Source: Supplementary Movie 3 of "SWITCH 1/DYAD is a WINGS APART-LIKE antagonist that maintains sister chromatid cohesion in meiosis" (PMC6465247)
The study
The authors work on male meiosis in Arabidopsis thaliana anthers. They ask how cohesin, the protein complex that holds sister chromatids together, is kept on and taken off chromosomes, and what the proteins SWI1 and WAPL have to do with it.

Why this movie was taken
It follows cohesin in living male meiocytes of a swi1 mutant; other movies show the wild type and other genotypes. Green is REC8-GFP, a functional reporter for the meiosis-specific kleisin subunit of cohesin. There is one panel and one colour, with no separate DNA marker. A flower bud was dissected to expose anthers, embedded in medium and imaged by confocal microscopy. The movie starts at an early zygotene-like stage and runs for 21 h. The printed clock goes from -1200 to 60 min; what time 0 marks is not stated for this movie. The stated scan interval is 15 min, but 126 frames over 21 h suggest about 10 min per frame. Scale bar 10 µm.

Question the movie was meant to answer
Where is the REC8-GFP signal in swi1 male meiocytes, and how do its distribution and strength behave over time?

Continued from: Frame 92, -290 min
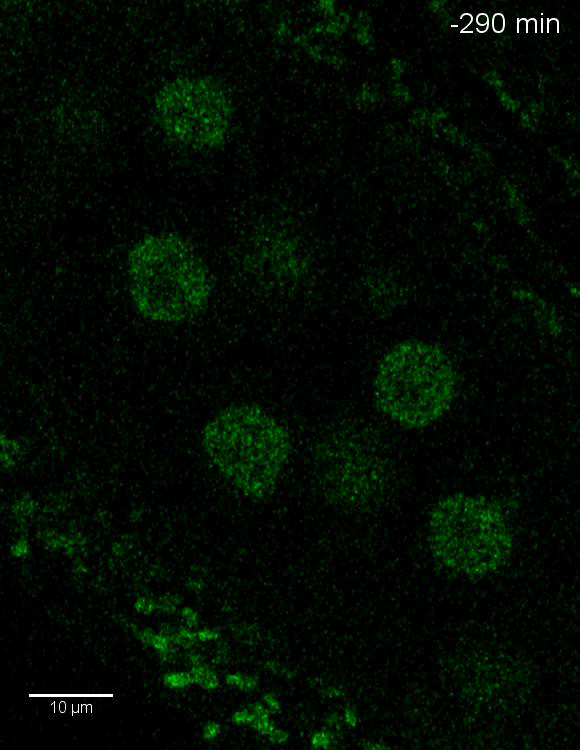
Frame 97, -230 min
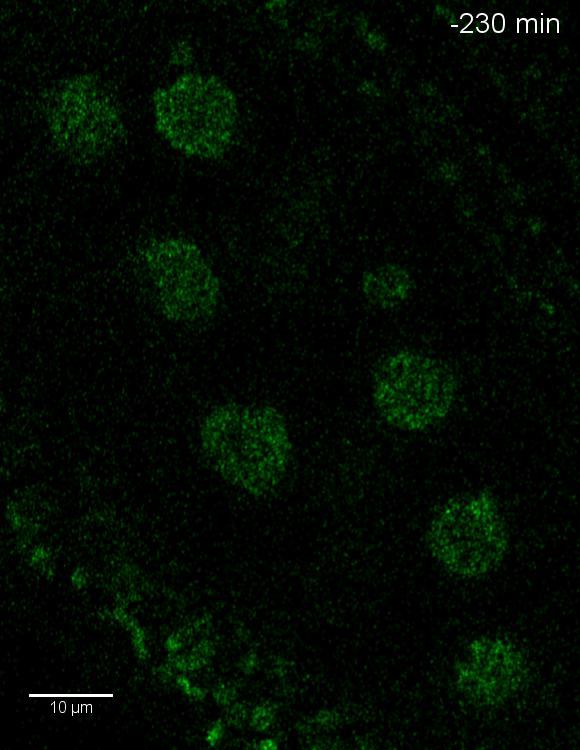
The meiocytes remain in prophase and keep REC8 in intact nuclei over this hour, with no visible axis assembly, condensation or cohesin loss. Until -240 min the main nuclei change little. At -230 min the two faint mid-locule nuclei vanish, while the lowest nucleus, the uppermost one's neighbour and the small profile near the right-hand wall come up together. The wall plastids also change pattern, so the section has jumped in depth.

The upper left nucleus, which showed its REC8-poor zone at -280, -270 and -240 min, now looks narrower, evenly filled and soft-edged, as expected for a cut away from its nucleolus. The left-central nucleus was round again by -270 min, so its earlier taper was not lasting remodelling.

The small body touches the uppermost nucleus at -280 and -270 min, and the lower right nucleus now carries a short pointed projection where its counterpart lay. This again favours lobes, though overlapping fragments remain possible. The newly exposed nuclei are as grainy and threadless as the others, consistent with a largely unbound REC8 pool throughout the locule.

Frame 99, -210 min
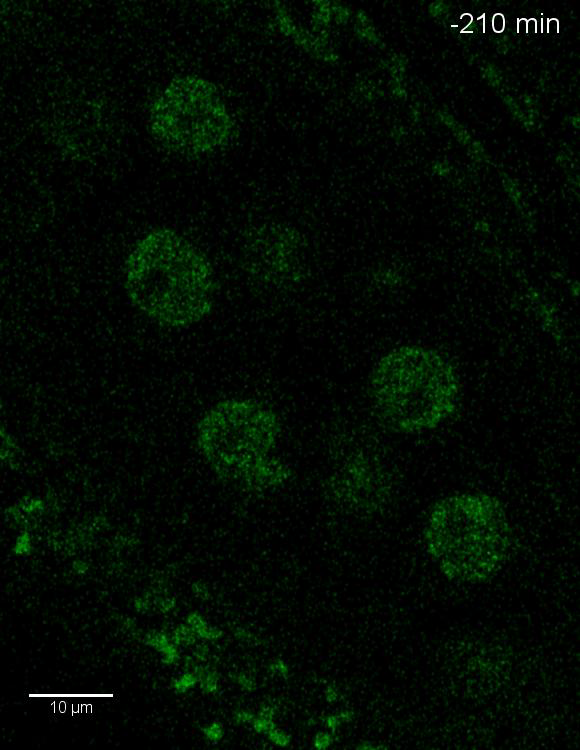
The meiocytes remain in prophase and keep REC8 in intact nuclei, and these 20 minutes mostly undo the last jump in section depth. The lowest nucleus, the uppermost one's neighbour and the small profile near the right-hand wall weaken at -220 min and are almost gone at -210, while the two mid-locule nuclei return faintly, so this is not cohesin loss. The upper left nucleus is round again by -220 min and shows its REC8-poor zone at -210, so its nucleolus had only left the section. The lower right nucleus shows a similar zone.

The left-central nucleus now has a notch in its side, with REC8-GFP continuing into a short lobe beside it. It was elongated but unnotched 10 minutes earlier, so a new cut through an uneven nucleus is likelier than rapid remodelling. This makes an irregular, lobed envelope more plausible in several cells, and its earlier taper may have been the same lobe. REC8 is still grainy, without long axes.

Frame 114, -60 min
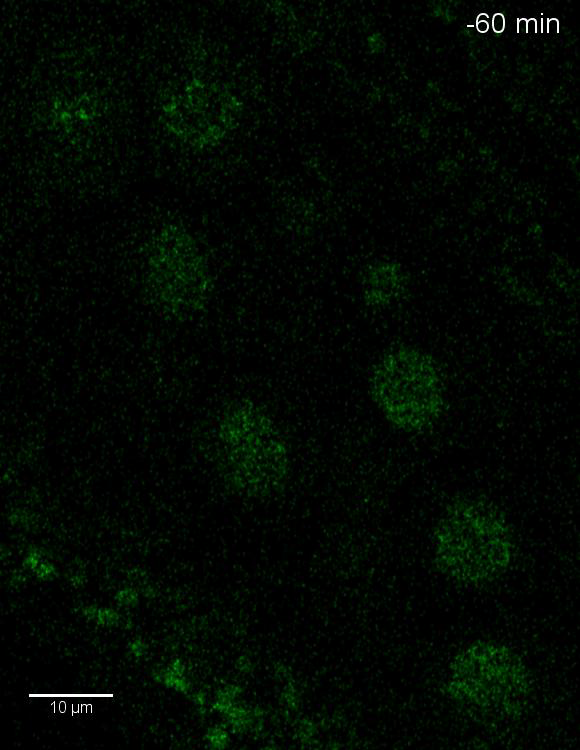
The meiocytes keep REC8 in intact nuclei until about -70 min, but the nuclei are changing as late prophase runs on. The five main ones dim by roughly 10–20% between -210 and -90 min, the upper left and left-central ones become oval, and REC8-GFP looks patchier than before, often with a brighter rim. Early chromatin condensation would do this, though no long axes form.

By -60 min the uppermost two may be starting to leave this long prophase state. In the uppermost one, REC8-GFP breaks into short bright streaks around a dim interior, the crisp edge goes and a faint haze extends beyond it; its neighbour shows a few bright spots within a similar haze. Chromatin condensing with residual REC8 while soluble REC8 escapes through a failing nuclear envelope would look like this. A grazing section could mimic part of it, so I hold this as probable.

The section did move at -60: the lowest nucleus reaches full width, the two left-hand nuclei shrink and blur, and the wall plastids dim too. That last dimming is therefore not evidence of cohesin loss, and the lower nuclei remain diffuse.

The notched left-central nucleus looks two-lobed at -190 and cleft again at -160 min, but single from -150, so my lobed-envelope reading is weakened; a nucleolus against the envelope could have made the notch.

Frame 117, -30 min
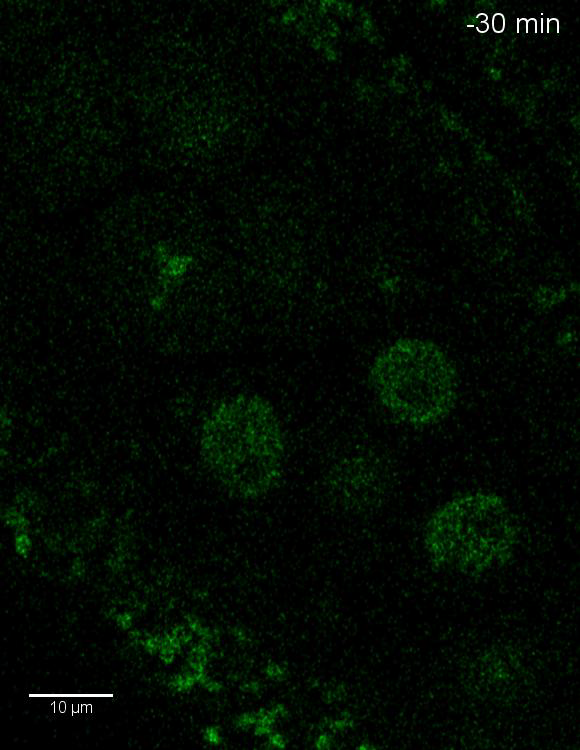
Meiocytes at the upper end of the locule are now leaving prophase, and their nuclei release REC8 into the cytoplasm. The clearest case is the upper left cell. At -50 min REC8-GFP fills its intact nucleus; at -40 only haze and a faint streak remain; at -30 a bright clump about 4–5 µm across, with a small separate piece, lies within haze spreading through the cell. The section at -30 is close to that at -50, judging by the wall plastids and other nuclei, so drift alone cannot explain this. The nuclear envelope has probably broken down, freeing soluble REC8 while condensed chromosomes keep a bound remainder.

The nearby uppermost cell is ahead: it holds bright streaks within haze at -50 and -40 min, then haze with no distinct streaks at -30, which strengthens my -60 min reading. Its chromosomes may have lost their REC8 or left the section. The three main nuclei further down remain full-sized, so exit is staggered along the locule. The escaping pool strongly supports much REC8 being unbound, but the clump and streaks suggest that some cohesin survives without SWI1.

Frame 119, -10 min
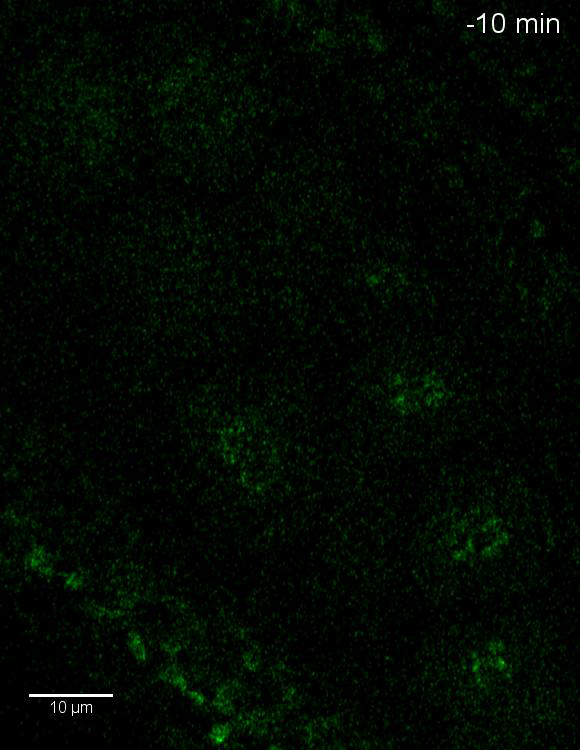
The remaining meiocytes now leave prophase, and the soluble REC8 that filled their nuclei escapes abruptly. At -20 min the three main nuclei are still full and sharply bounded, one with its REC8-poor zone. By -10 min all three have lost their even fill and edge, leaving short bright streaks within faint haze. The lowest nucleus had become broad haze by -20 min and now shows bright clumps. The section has shifted, but it would hardly produce the same pattern in all four cells; envelope breakdown is likelier. Dilution into the larger cytoplasm can explain the dimming without proteolysis, and the streaks are probably REC8 still on condensed chromosomes.

The upper left cell's clump becomes a bar about 10 µm long and 2 µm wide at -20 min, resembling a metaphase plate edge-on, then disappears by -10. Anaphase cleavage or loss from the section could explain that.

Exit spans only tens of minutes after many hours of prophase, so these cells are fairly synchronous, with the lowest preceding the middle three rather than following a simple wave.

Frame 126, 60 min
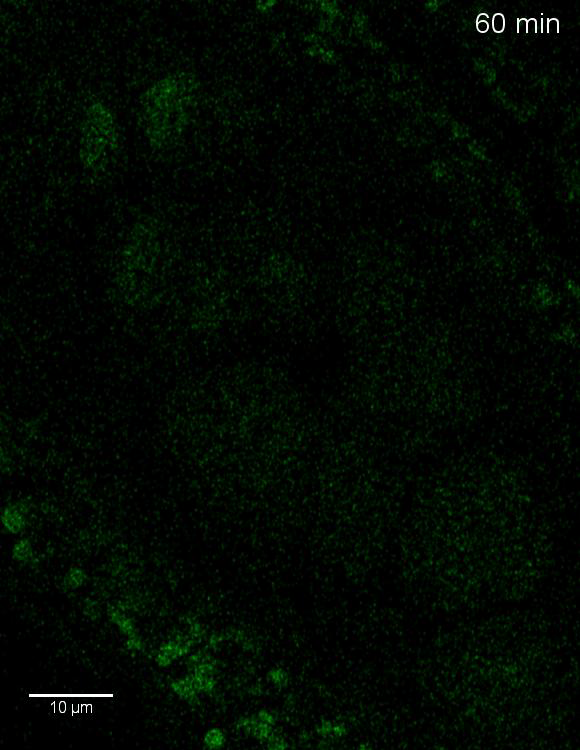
The remaining meiocytes gather their residual REC8 on chromosomes, form a plate and then lose it, while cells at the upper end of the locule probably rebuild nuclei. At 20 min the left-central cell's clump becomes a bar about 10 µm long and 3 µm wide, like the one seen in the upper left cell at -20 and probably a metaphase plate edge-on; it is gone at 30. The lower right cell holds a compact clump until 20 min and loses it by 30; the right-central and lowest cells lose theirs earlier. Loss soon after a plate in a second cell makes separase cleavage at anaphase I likely, although chromosome separation is not visible. REC8 at centromeres, expected to persist in wild type, cannot be made out here.

Most REC8-GFP is not destroyed. In the lower right cell the haze, about 18 µm wide, holds at 40–60 min roughly the same total signal as its nucleus did before exit, if both are treated as spheres.

From 0–20 min a body brightens in each of the two uppermost cells, and by 60 min both are ovals about 8 µm long. Each lies in a separate cell outline, so they are probably not sisters of each other. From 40 min the upper left cell shows a fainter pair within one outline, which may be sister nuclei. These are probably post-anaphase nuclei re-importing soluble REC8-GFP, or a fragment carrying GFP.

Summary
REC8 closes the cohesin ring that holds sister chromatids together; WAPL can open that ring, and separase cuts REC8. In these swi1 meiocytes, REC8-GFP fills nuclei from -1200 to roughly -60 min, grainy and without convincing long axes. The main nuclei grow from about 9 to 10 µm, and two become oval late on. REC8-poor zones, probably nucleoli, recur through this prophase. Fast brightening and fading of single nuclei reflects the section moving in depth.

Between about -60 and -10 min, the nuclei lose their sharp edges within tens of minutes of each other. REC8 spreads through the cytoplasm, probably after nuclear envelope breakdown, while clumps and streaks remain, probably on condensed chromosomes. Metaphase-like bars form in one cell at -20 and in another at 20 min; each is gone 10 minutes later, which fits separase cleavage at anaphase I, although separation is not visible. From 0 to 60 min, bodies at the upper end sharpen into ovals, probably new nuclei importing REC8-GFP.

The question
Location is clear: REC8-GFP is nuclear and diffuse through prophase (-1200, -800, -450, -230 min), cytoplasmic with residual clumps at exit (-40 to 20 min), then mostly haze with a few upper nuclei (60 min). Strength rises by roughly 50–80% in the main nuclei until about -600 min at nearly constant width, so REC8 accumulates. It stays level to about -450, then falls by about a quarter to a third by -90. Nuclear swelling can dilute much of this, and bleaching or depth may add, so true loss in prophase is probably small. At exit the pool disperses and is largely conserved. In the paper's wild-type movies, REC8 forms threads and fades to about a tenth of its peak before the same clock zero. In swi1 wapl1 wapl2, nuclei are also diffuse at first, but threads appear from about -240 min and bright plates by 0. Together these support poor, WAPL-dependent chromosomal retention without SWI1 and a large unbound pool that persists. The bound fraction remains unmeasured.

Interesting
Some REC8 probably stays on chromosomes without SWI1, as clumps and bars between -30 and 20 min. This could be a WAPL-resistant fraction, perhaps centromeric, or REC8 trapped nonspecifically. Confidence is moderate. Imaging with a DNA and a centromere marker, plus photobleaching, would test it.

The haze and the later ovals suggest that most soluble REC8-GFP escapes destruction and is re-imported, or that a GFP-bearing cleavage fragment is. I am moderately confident that the ovals are new nuclei and cannot tell which form they hold. Staged immunoblots and a separase-resistant REC8 would help, with an envelope marker to confirm nuclei.

Small REC8-GFP bodies recur beside the uppermost and lower right nuclei from about -510 to -230 min, and a profile near the right-hand wall stays only about 5 µm wide throughout prophase. The bodies could be nuclear lobes or detached fragments; the profile an off-centre cut or a genuinely small nucleus. Many small nuclei also appear in the swi1 wapl1 wapl2 movie, but I am not sure that they are related. Z-stacks with envelope and DNA markers in wild type and swi1 would decide.

